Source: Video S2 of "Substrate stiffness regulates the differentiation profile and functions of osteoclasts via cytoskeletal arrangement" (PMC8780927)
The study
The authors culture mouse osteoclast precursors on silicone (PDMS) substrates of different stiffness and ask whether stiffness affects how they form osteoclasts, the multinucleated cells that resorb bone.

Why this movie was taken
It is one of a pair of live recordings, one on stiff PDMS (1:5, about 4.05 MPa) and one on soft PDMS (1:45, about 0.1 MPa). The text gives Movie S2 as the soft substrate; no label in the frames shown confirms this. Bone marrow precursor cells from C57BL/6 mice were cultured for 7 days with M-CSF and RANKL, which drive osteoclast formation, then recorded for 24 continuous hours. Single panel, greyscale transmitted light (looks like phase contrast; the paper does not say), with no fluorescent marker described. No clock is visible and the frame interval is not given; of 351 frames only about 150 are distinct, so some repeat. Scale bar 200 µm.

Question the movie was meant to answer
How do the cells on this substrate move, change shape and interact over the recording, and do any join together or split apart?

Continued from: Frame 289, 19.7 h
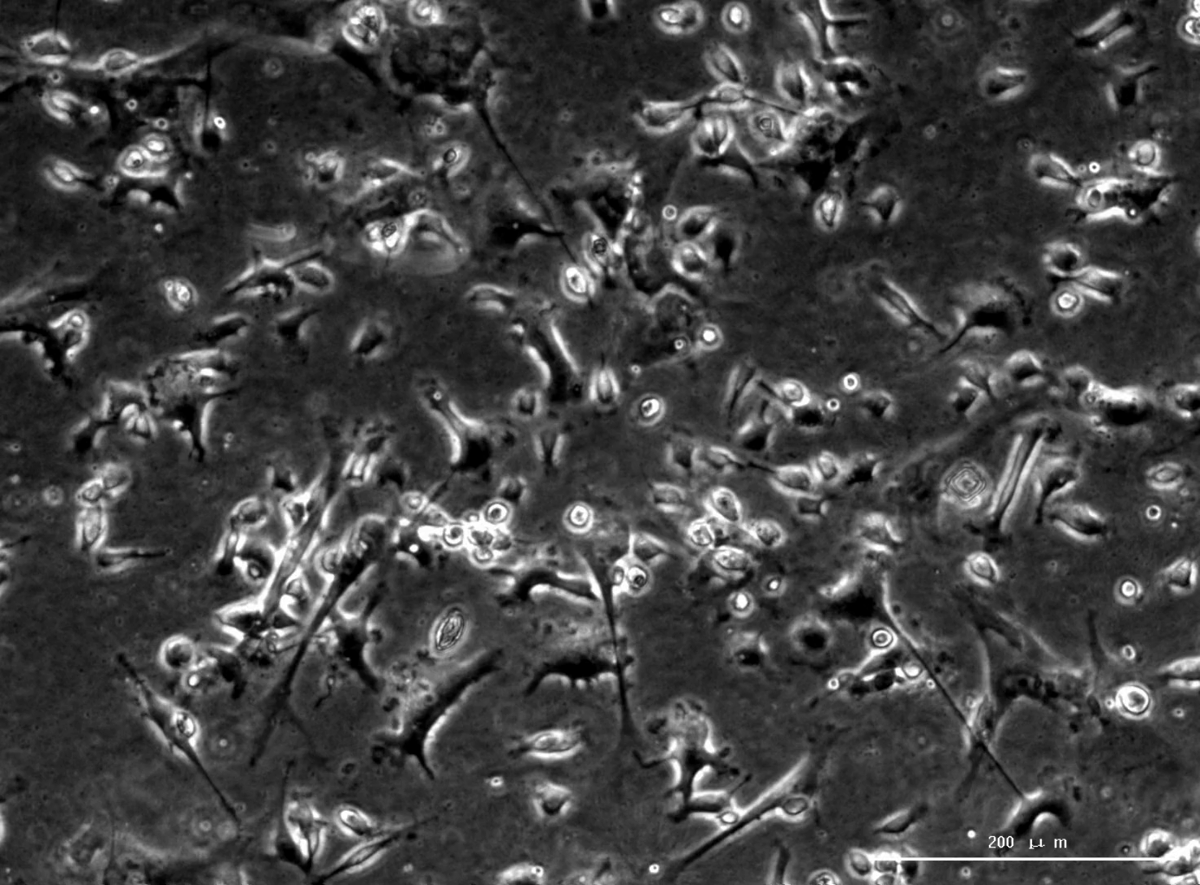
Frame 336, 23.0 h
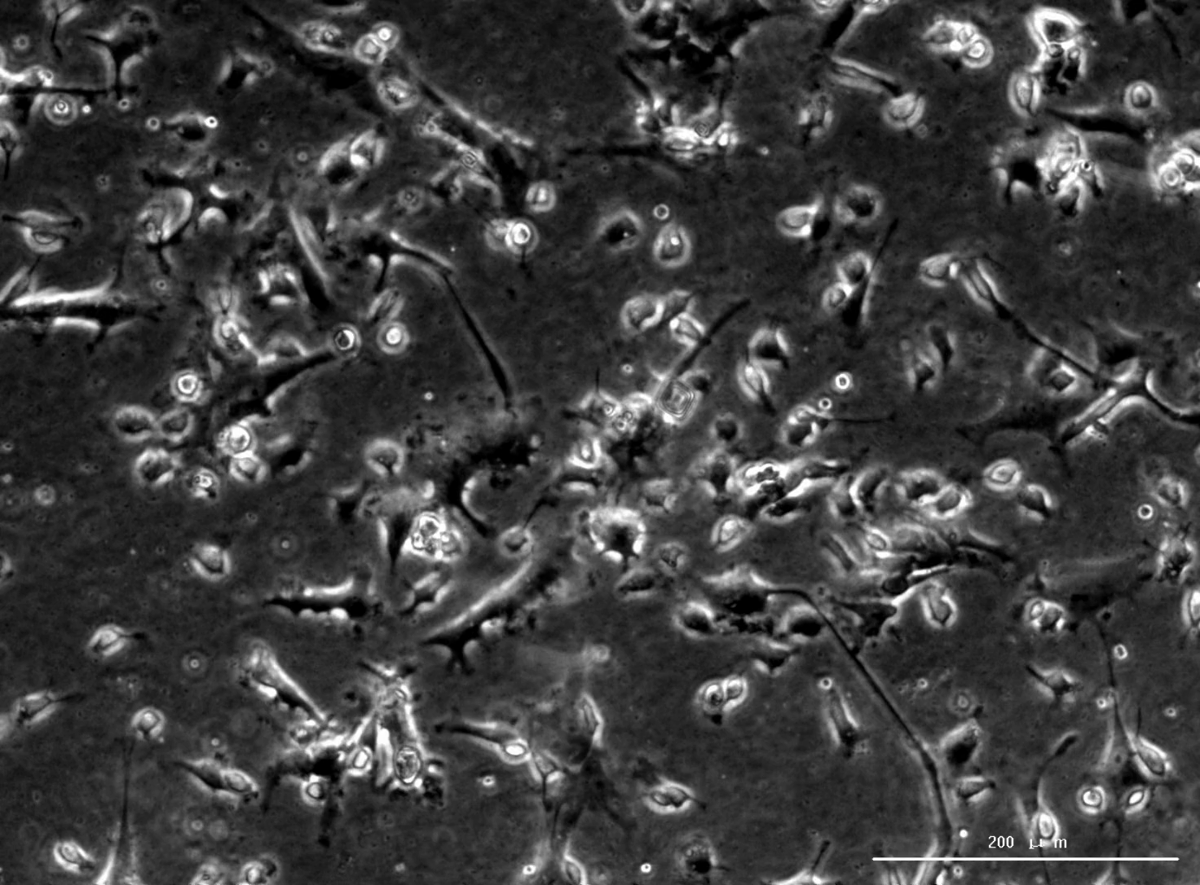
The cells lose some tethers and keep another for hours. At lower right, a process from the same granular body is visible in every image. It shortens and is crowded by other cells at about 20.5 to 20.8 h, where its lower end may let go and reattach, shows clearly again by 21.2 h and is drawn out to roughly 200 µm by 23.0 h. Both ends move meanwhile, so this is a tether under repeated pull and, if unbroken, the most durable link here. At left, by contrast, a dark tapered body thins to a thread of about 150 µm between 21.9 and 22.4 h, then the thread is gone by 23.0 h, probably because its end detached or it broke.

In the centre, several elongated cells lie in parallel at 21.4 h and give way to a granular spread body. By 22.4 h a long process from a cell above reaches this body, and at 23.0 h its tip still meets the margin. This could be a fusion contact or a remnant of separation, but touch alone is simpler without visible nuclei.

The upper-centre body, if the same cell, is a thick band again by 23.0 h, so its thinning was probably reversible reshaping, not early fission.

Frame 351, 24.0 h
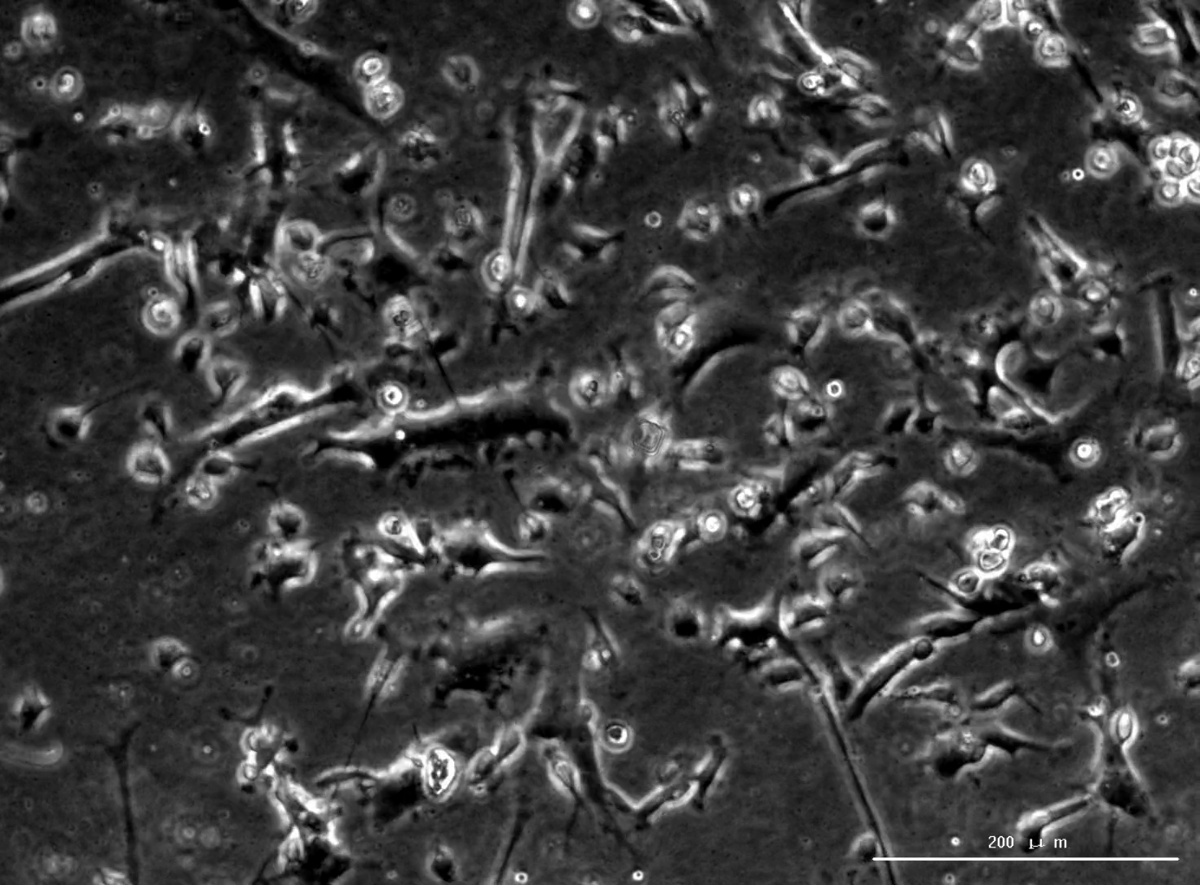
The recording ends with the cells still trading contacts, and the central contact I raised as possible fusion has not become a merger. The process from the cell above is a band at 23.3 h but only a fine thread by 23.7 h, and a shorter remnant is still visible at 24.0 h. Meanwhile the granular body arches, then draws into a bar about 165 µm long, probably by actomyosin contraction. Touch or retraction therefore fits better than fusion.

The lower-right tether lasts the full hour, and a long cell beside it is drawn out to roughly 200 µm by 23.7 h. The strand near the right edge is gone by 23.7 h, so tether lifetimes vary widely.

Below the centre, a broad granular sheet at 23.7 h gives way to a granular body beside an armed cell. Fission or overlapping neighbours could explain this; without visible nuclei, neither fusion nor fission is proven anywhere in the movie.

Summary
Osteoclast precursors driven by M-CSF and RANKL form a mixed population here: small rounded or spindle cells among large, spread, granular cells that are probably osteoclasts. In other cultures, touching precursors fuse through DC-STAMP, and osteoclasts divide when compartments crawl apart on thin tubes that stretch and break (PMC3349023). Here the cells mostly crawl, spread, contract and exchange contacts, probably through cycles of protrusion, adhesion turnover and actomyosin pull.

A long process anchored to one cluster at 0.0 h is gone by 4.0 h. By 7.4 h spread cells are linked by taut strands meeting at one node, and a compact aggregate that kept its internal borders has mostly dispersed by 8.7 h. The field becomes more crowded over about the first 12 h, then levels off; division, settling or inward crawling could each explain it. Two granular bodies below the node join by a bridge at 11.2 h and stay linked to 14.7 h. A central shaft clear from 15.3 h lengthens to about 200 µm and is lost by 17.8 h, while a lower-right tether is visible from 17.3 h to the end. At 24.0 h separate rounded cells and elongated spread ones remain. Images come only about every 20 minutes, so fast contacts are missed and many cell identities are uncertain.

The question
The movie answers this partly. Motion and interaction are clear: cells crawl, switch between sheets, stars, bars and threads, and make contacts that usually come undone (0.0 to 8.7 h, 12.8 to 13.6 h, 23.0 to 24.0 h). Joining is not shown: no contact becomes a convincing, lasting merger. The companion recording from the same study shows rounded, flat granular cells about 140 to 200 µm across late on; no cell here forms such a disc. Splitting is suggested but unproven. The best candidates are the central shaft that stretches and disappears between two granular cells (16.7 to 17.8 h) and the granular body losing an arm (7.4 to 8.1 h), yet neighbours letting go would look the same without visible nuclei or membranes. The column parting at 12.8 to 13.6 h is weaker, because its lower cell was already separate beforehand. The substrate is unconfirmed, and two recordings cannot establish an effect of stiffness.

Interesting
1. Tethers of 100 to 200 µm stretch, straighten and often vanish, but one may last nearly seven hours. They could be retraction fibres, nanotubes, thin cells or tubes between dividing osteoclast compartments; I am confident they change, unsure what they are. Nuclear, actin and tubulin labels, dye transfer between the ends, and laser cutting to look for recoil would separate these. Beads in the substrate would exclude PDMS wrinkles for the straightest lines.

2. Rounded cells repeatedly crowd spread cells (7.4, 13.6, 16.7 h) but keep their outlines, and some lie on the central shaft before it is lost. They could be attracted precursors, loosely attached cells, dying cells awaiting engulfment, or small mononuclear cells like those seen where osteoclast tubes break (PMC3349023). The crowding is fairly clear, its cause is not. Mixing two colours of precursors with a death dye, with and without DC-STAMP, and imaging every minute would test this.

3. Dark specks fringe some spread cells, such as the granular cell below the centre at 16.7 h and the long bar at 24.0 h. They might be podosome clusters, vesicles or membrane left by retraction; my confidence is low. Live F-actin, vinculin and membrane imaging at the substrate surface would tell.

